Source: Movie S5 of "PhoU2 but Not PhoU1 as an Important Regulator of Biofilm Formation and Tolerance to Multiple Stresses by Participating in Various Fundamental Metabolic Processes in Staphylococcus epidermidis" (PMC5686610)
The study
The authors delete phoU1 or phoU2, two genes related to the phosphate transport regulator phoU, in the biofilm-positive clinical strain S. epidermidis 1457, and test growth, biofilm formation and stress tolerance.

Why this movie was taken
It is one of five movies (S1 to S5) of biofilm formation under flow in a BioFlux 1000 microfluidic channel. Five strains were made: the parent, the phoU1 deletion, the phoU2 deletion, the phoU2 deletion with a phoU2 plasmid, and the phoU2 deletion with the empty plasmid pCN51. The file carries no strain label; by the paper's usual listing order the fifth may be the empty-plasmid strain, but this is unsure. Bacteria were seeded into the channel, left 1 h at 37°C, then fed tryptic soya broth at 0.15 dyne/cm². Single grey-scale view, apparently bright-field, with no fluorescent marker. Images were acquired every 10 min; no clock or scale bar is given.

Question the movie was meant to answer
Does this strain build up a biofilm in the channel under flow, and if so when, where and how much?

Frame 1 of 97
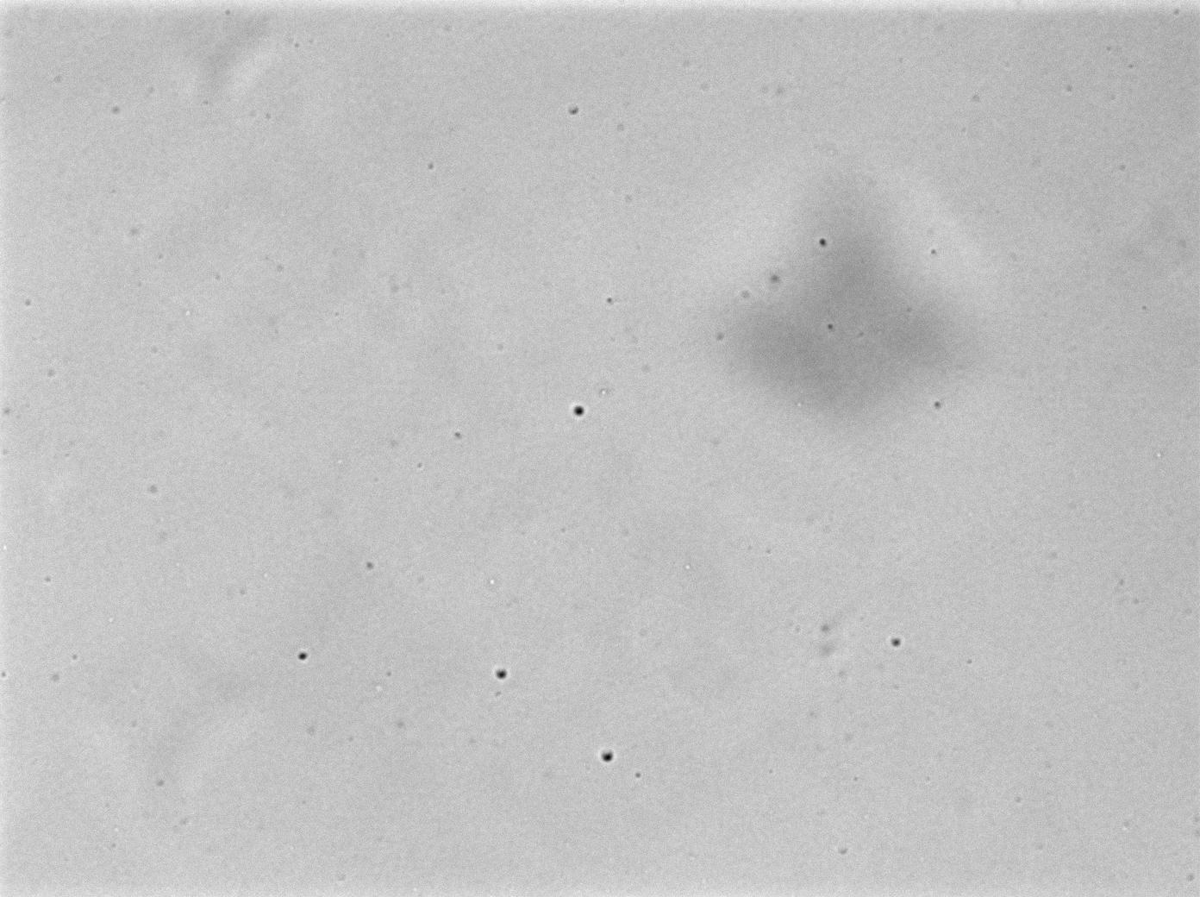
Staphylococcus epidermidis is a non-motile coccus, so it reaches a surface by settling or being carried there, then holds on with wall-anchored adhesins and the autolysin AtlE. In strain 1457, attached cells are known to bind one another mainly through the polysaccharide PIA, made by the icaADBC enzymes, with the protein Aap and extracellular DNA contributing. Daughter cells that stay glued together build clusters, while weakly held ones are carried off by the broth. PhoU proteins in other bacteria restrain phosphate uptake and signalling, and their loss disturbs metabolism and stress tolerance. The experiment asks whether that regulation also matters for building a biofilm under gentle shear; which strain this is remains uncertain.

At the start, the population is at most sparse, and no biofilm is present. The channel floor is almost bare, with scattered small specks, a few sharply focused and many faint, and no clusters or continuous layer. Some are probably attached cocci or small groups, but without a label they cannot be told from dust; growth in place would identify them. The large diffuse shadow is out of focus and probably not a colony. With nutrients now supplied, any founders must divide and keep their progeny attached.

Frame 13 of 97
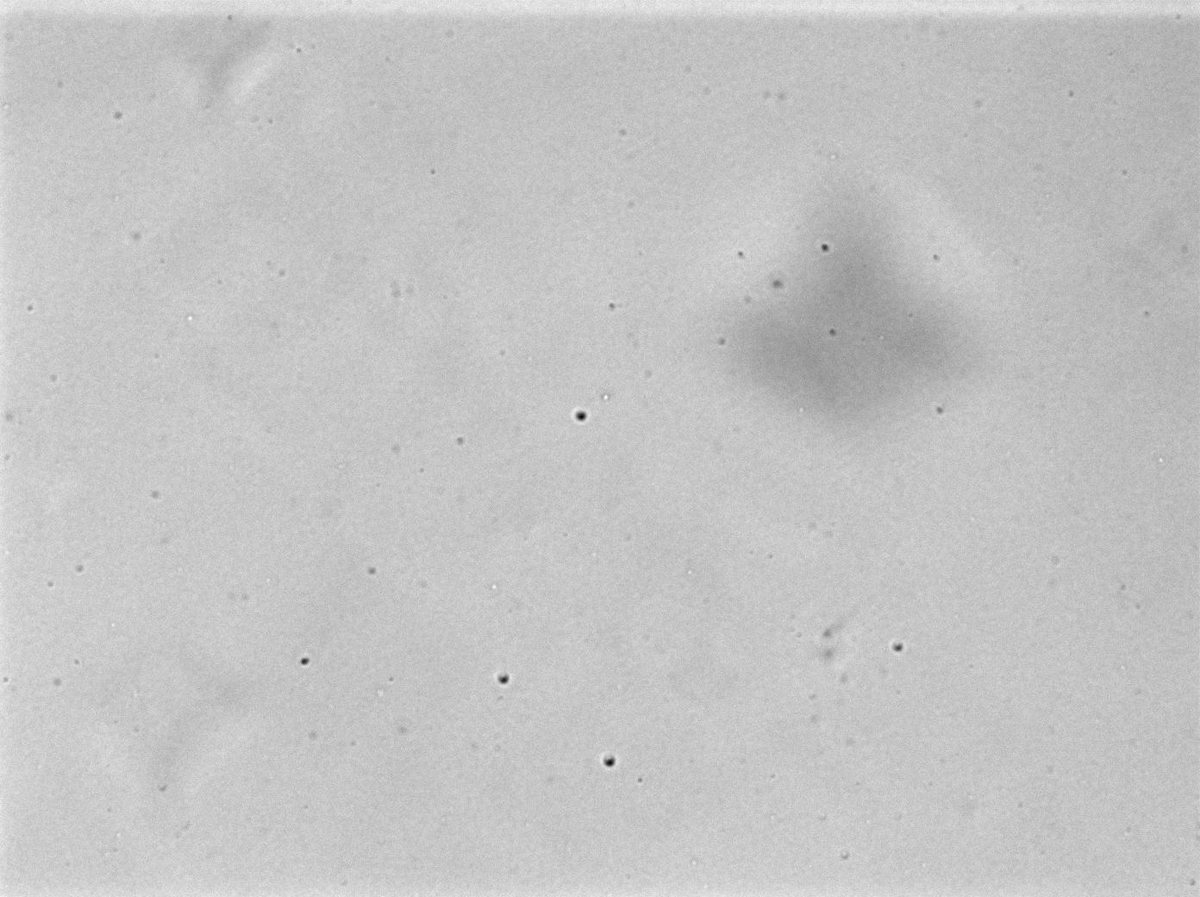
One small group of attached cocci is probably growing here and then losing most of its cells, on a surface outside the focal plane. A faint, defocused patch in mid-channel, on the side away from the upper wall, holds its place and strengthens about threefold between 10 and 90 min of flow. That is a doubling roughly every 50 min, which fits cocci dividing and keeping their daughters, although captured cells would add to it. By 100 min most of its signal has gone within one interval and only a weak trace stays, so its cohesion probably failed under shear and left a few cells behind.

The sharp specks behave differently. In rich broth at 37°C, S. epidermidis typically doubles in well under an hour, yet none of them becomes a cluster over two hours. The darkest keep their size and spacing, which weakens my earlier suggestion that they are attached cocci; they are more likely inert particles or channel flaws. One speck disappears early, another settles beside the diffuse shadow and stays, and one more lands later near the opposite side. The shadow does not grow, as expected for something that is not a colony.

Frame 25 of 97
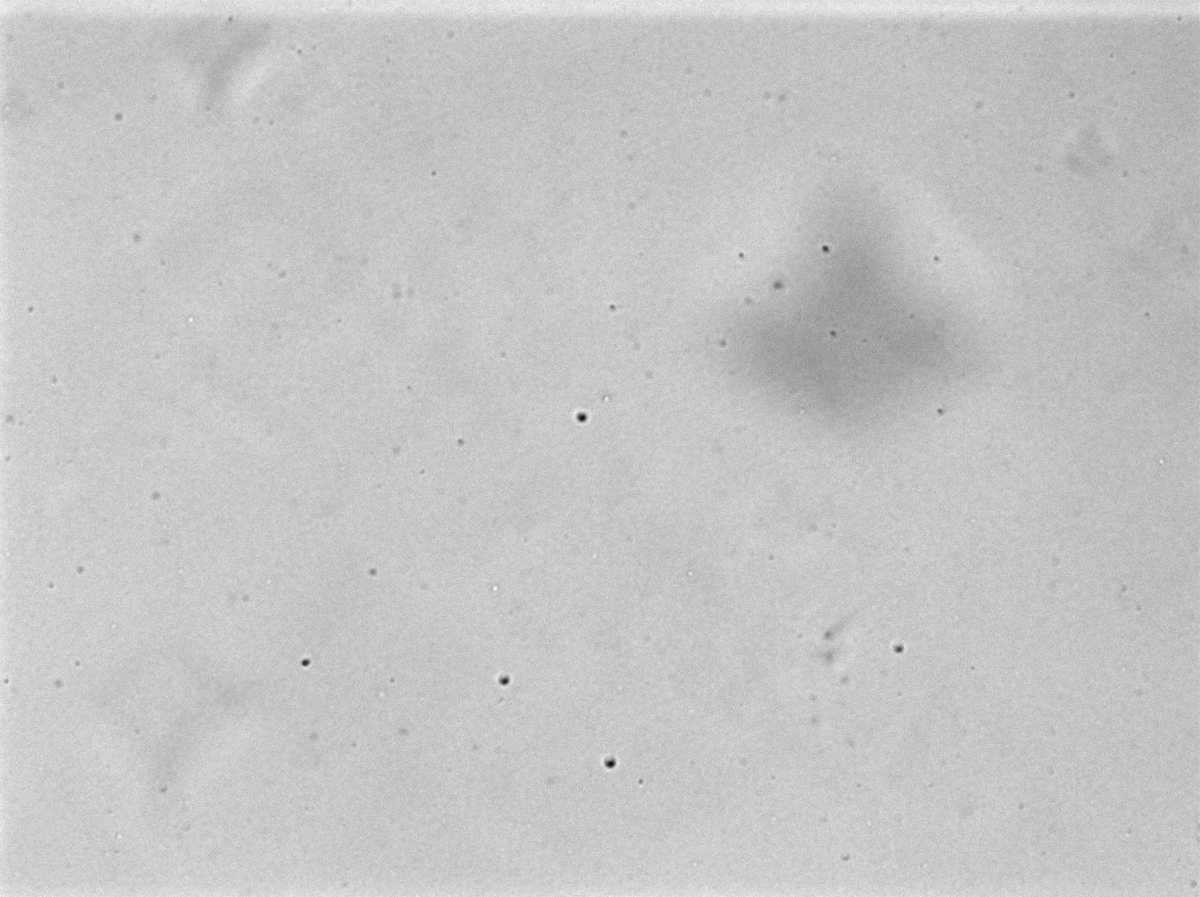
The surface population has lost its only visible growing group and still holds no lasting colony after four hours of flow. The remnant of the group that shed its cells can last be made out at 2 h 40 min and is gone ten minutes later, so growth had begun at this site but retention failed. The sharp specks keep their size and gain no neighbours, and now look even more like inert particles.

Meanwhile the bacteria reach this stretch more often. Faint arrowhead-shaped patches, the blurred image of a small object, rise from one or two per image to several. Most have nearly the same size, so they lie at about the same distance from the focal plane, which fits single cocci or small clumps touching one out-of-focus wall better than cells spread through the depth of the broth. Nearly all are gone from their place in the next image. Supply is therefore not the whole limitation: if these are bacteria, they arrive or roll along without lasting attachment. They may be progeny shed from growth elsewhere in the channel, though debris would look similar.

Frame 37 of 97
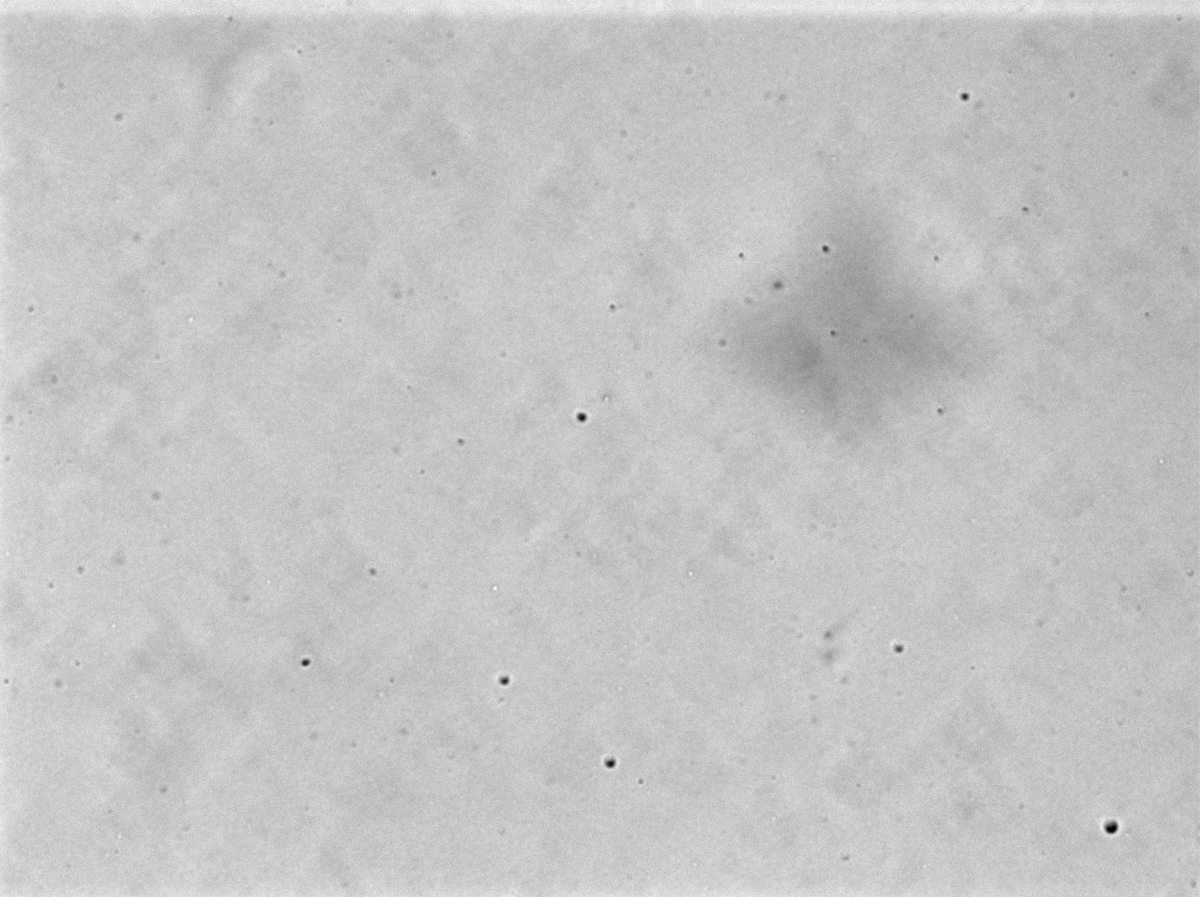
The bacteria are probably multiplying somewhere in the channel and seeding this stretch at a rising rate. From just after four hours the defocused patches increase about sevenfold in two hours, doubling roughly every 40 min, a rate plausible for cocci dividing in rich broth. Because fresh medium continually washes the channel, the rise needs a growing source, most likely attached growth upstream or in the inlet that sheds progeny. By six hours the patches overlap, mottling most of the field and the large shadow.

The cells still do not stay. Most patches share one size and outline, so they probably lie on or close to one out-of-focus wall, and nearly all have moved or left ten minutes later. Debris is a weaker explanation now that the increase is progressive.

The plane in focus gains almost nothing. One large dark particle arrived soon after four hours and has stayed without enlarging, another has just appeared near the upper wall, and the older specks remain solitary. The sharp plane is evidently not where most of the bacteria are.

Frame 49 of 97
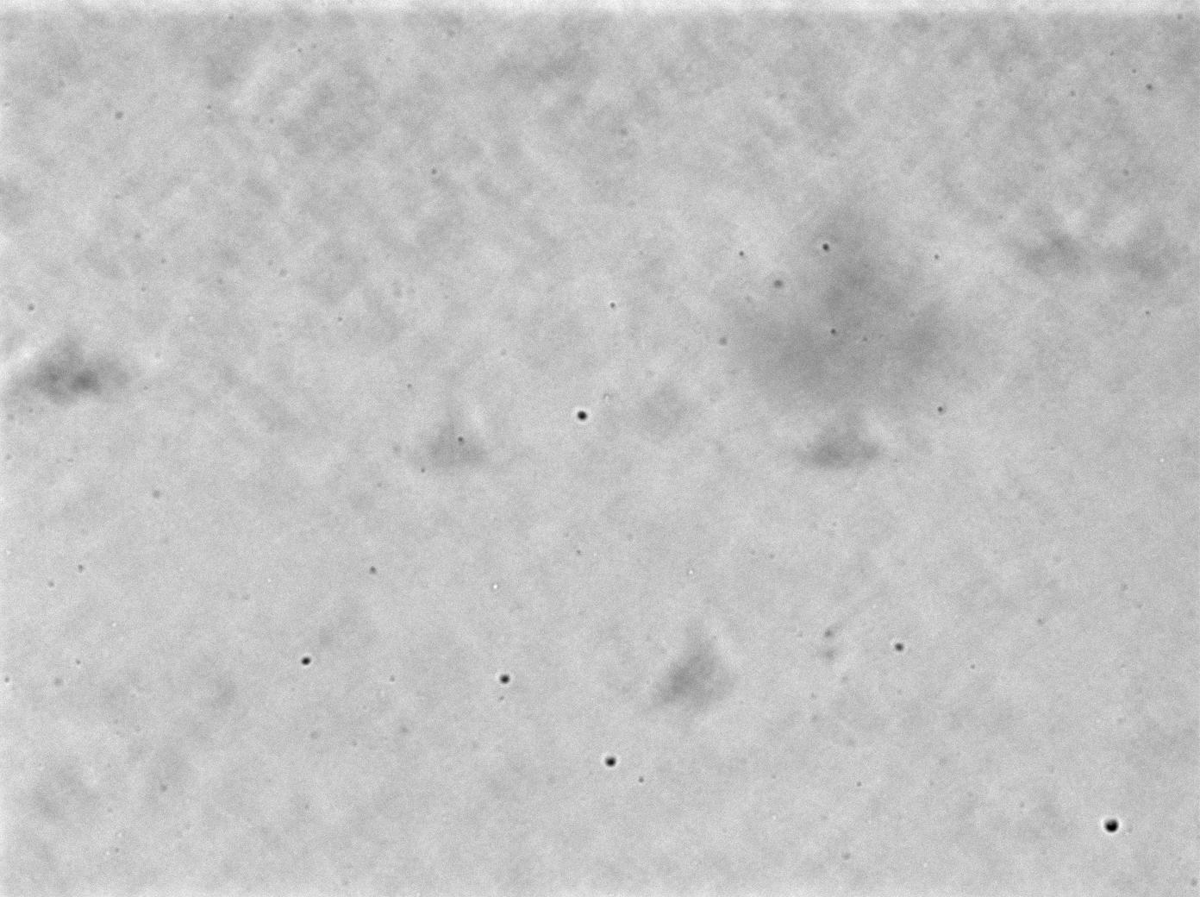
Bacteria are now founding microcolonies that hold their place against the flow. Between about six and eight hours a faint patch near one end of the field stays put and darkens steadily, and others take hold beside the large shadow, across mid-channel and farther from the upper wall, a timing that fits several separate founding events. The colony farthest from the upper wall rises on the same spot where a group grew and was shed in the first two hours. Its signal increases about fourfold between 6 h 40 min and 7 h 40 min, a doubling near 30 min, so division could supply most of it, with passing cells adding some. Survivors may have refounded it, but nothing was detectable there for about three hours, so a new arrival at a favourable spot is equally possible.

Retention probably depends on PIA between daughters, and it is not guaranteed: one patch visible before seven hours is gone by eight. The colonies share the blur of the earlier transient patches, so they probably stand on the same out-of-focus wall. The sharp specks still do not multiply, and the particle that had just landed near the upper wall soon left. Coverage remains patchy, well short of a continuous biofilm.

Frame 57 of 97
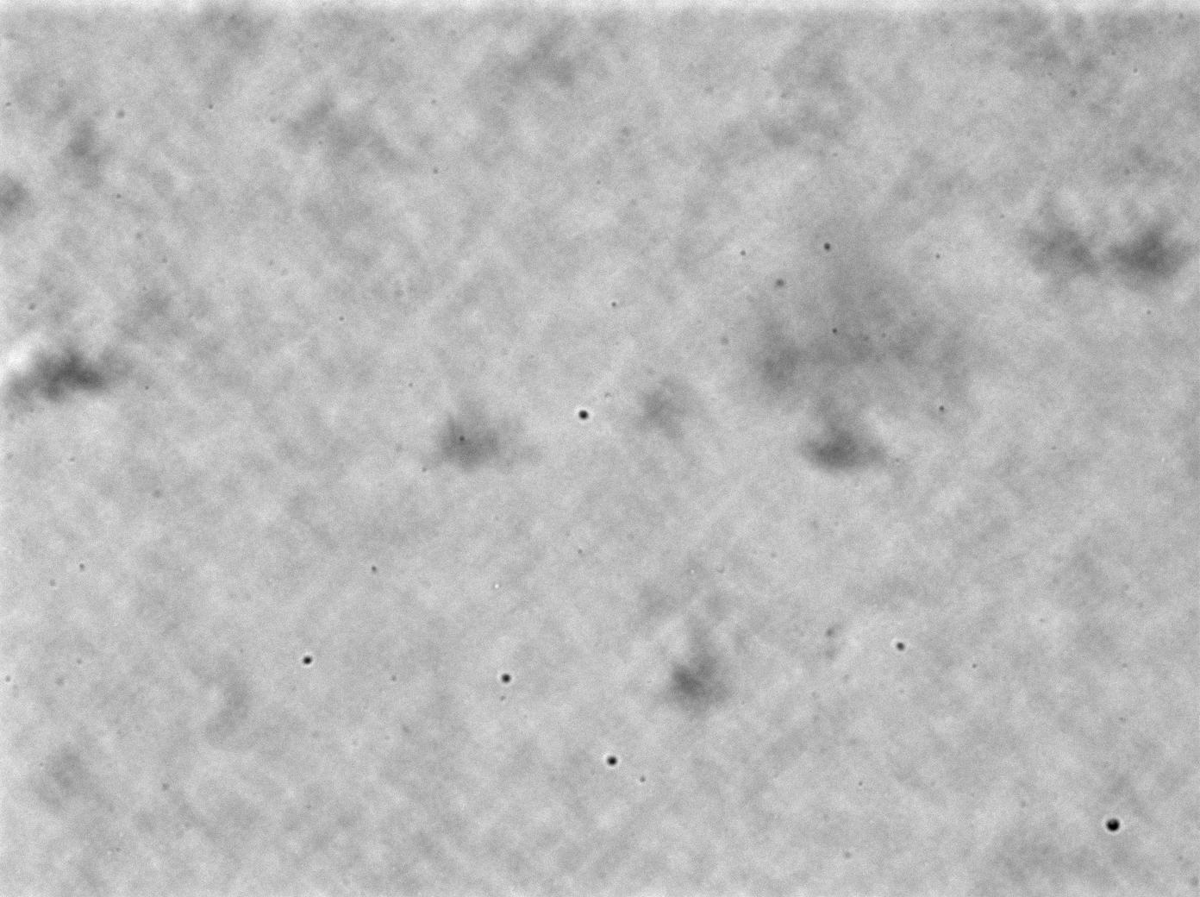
The founding clusters are retaining biomass and thickening in place. Over these 80 minutes the light absorbed by the colonies beside the shadow, across mid-channel and near both ends rises about 1.7- to 3-fold above their surroundings, without drift. That is roughly one to one and a half doublings, less than unrestricted growth in rich broth would give, so cocci are probably dividing and staying bound in a sticky matrix while part of the progeny is lost. Capture of passing cells may contribute, and growth in depth could be hidden by blur.

The rest of the surface is no longer bare. The whole field dims by about 5%, on both sides, with faint texture. A thin veil of cells on the out-of-focus wall, or a denser suspension above it, would do this; slow lamp drift is less likely because the dimming is uneven.

Fainter patches toward the upper wall begin to recur at the same sites, so some of the mottling there is probably becoming attached growth. Darker clumps also emerge within the lower part of the shadow, where bacteria may be accumulating over it. The sharp specks still do not multiply.

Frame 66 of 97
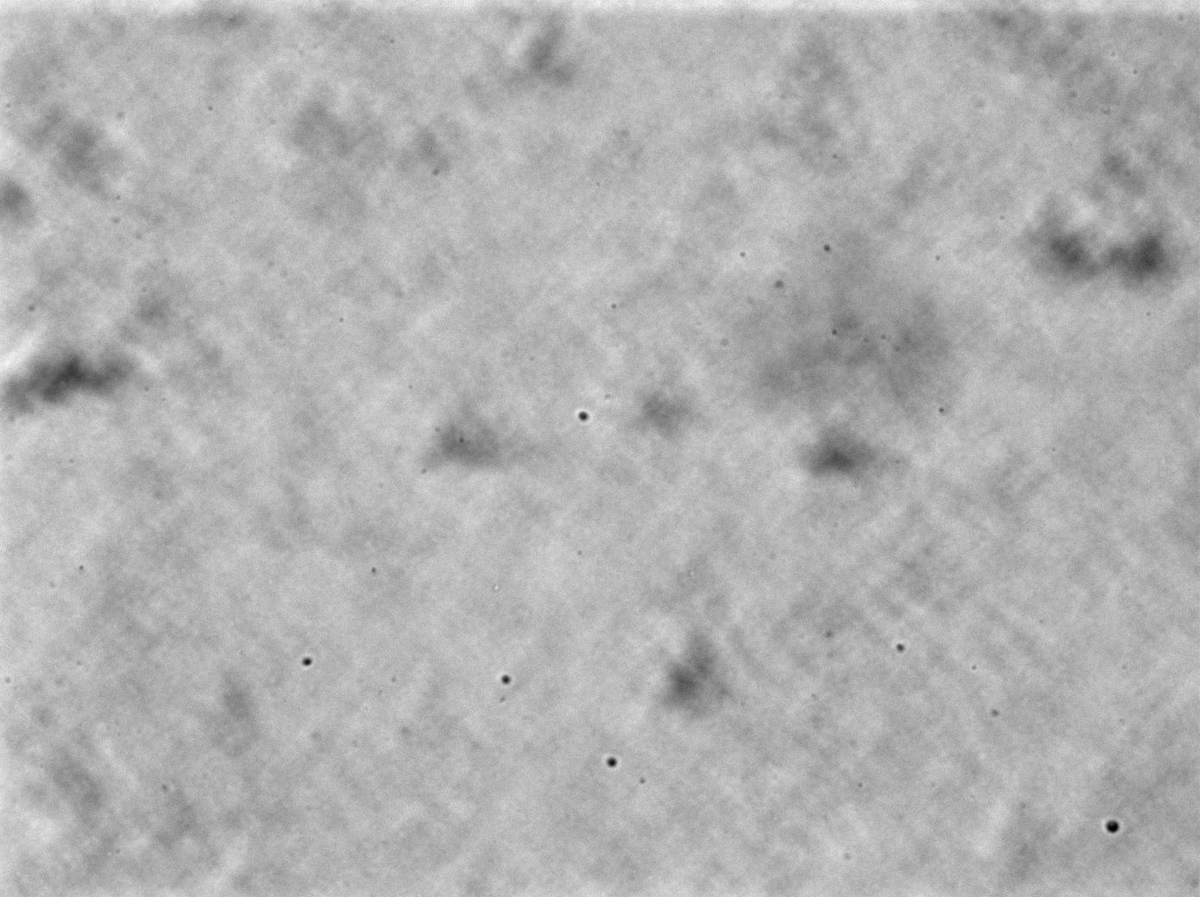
The biofilm is still gaining mass at sites already founded, but more slowly. Over 90 minutes the absorbance of the colonies above their surroundings rises by only about 15 to 55%, far less than one doubling per hour, so most new daughters are probably being lost, or division is slowing. Growth is uneven: the paired clusters near one end and the elongated one near the other gain most, while the larger mid-channel cluster hardly changes, as if shedding there nearly balances division. The colonies do not spread into a dense continuous layer.

Thin material still increases between them. The field as a whole now loses about 9% of its light, most in the corners far from the upper wall, so cells are probably collecting as a loose veil there, or the suspension is denser; blur prevents a choice.

Several faint patches near the upper wall persist and become more distinct, supporting attachment there rather than passing material. By contrast, the clumps over the large shadow rearrange, with the one on its left side fading, so the lasting accumulation I suggested there is doubtful. The sharp specks still do not multiply.

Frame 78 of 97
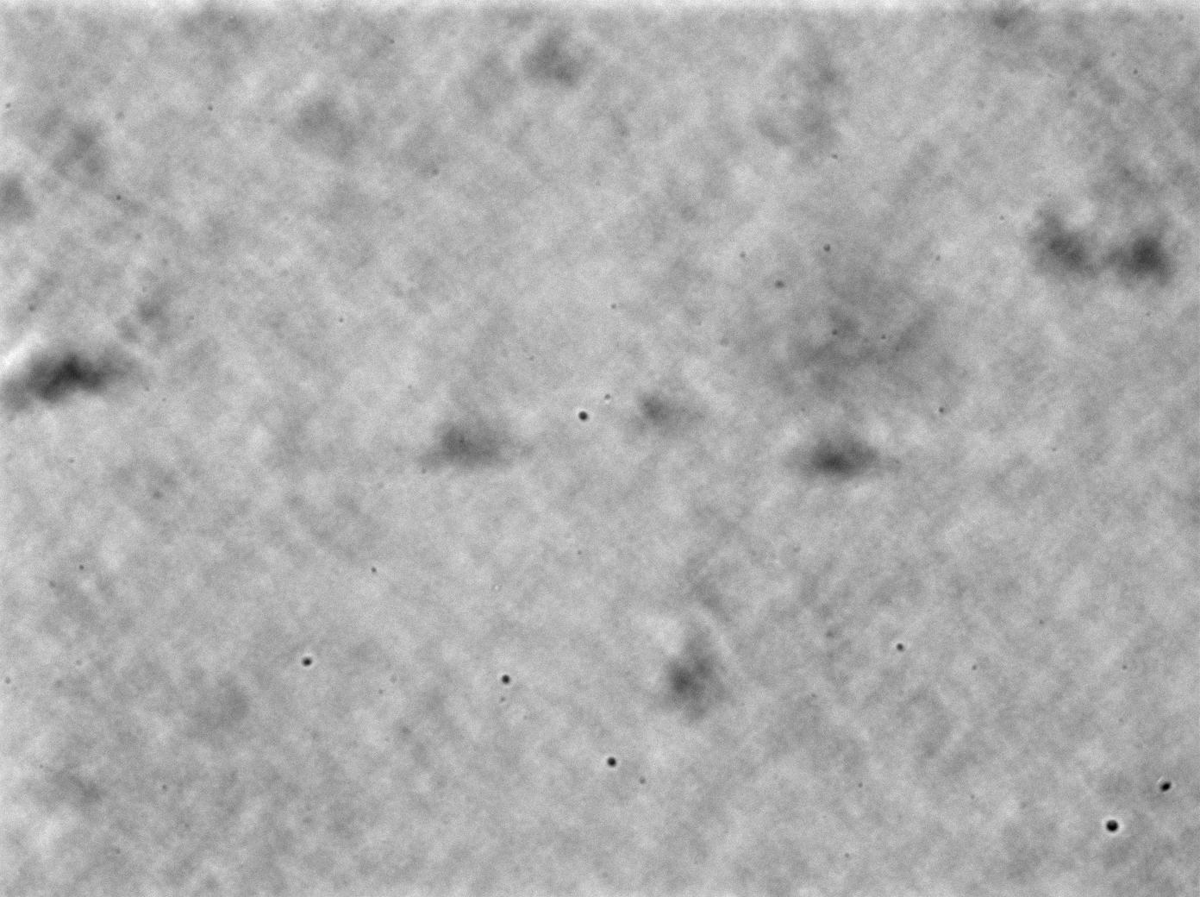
Biofilm accumulation has nearly stalled, with the colonies now keeping their biomass rather than visibly adding to it. Over two hours, the paired clusters, the elongated one near the opposite end and those in mid-channel hold their places, with little consistent darkening or spread. The earlier steady gain therefore no longer holds. With fresh broth still supplied, cocci are probably dividing while shear carries off roughly as many daughters as the matrix retains. Slower division inside the clusters could look the same, as could growth in depth that blur hides. In other S. epidermidis biofilms, phenol-soluble modulins help cells detach, but nothing here tests that.

New attachment remains weak. Toward the upper wall one patch becomes more compact while a smaller one fades, so not all the colonies I credited there are lasting. Faint patches in the opposite half shift without consolidating. One dark particle has just landed near the largest sharp speck, but a single arrival shows no growth.

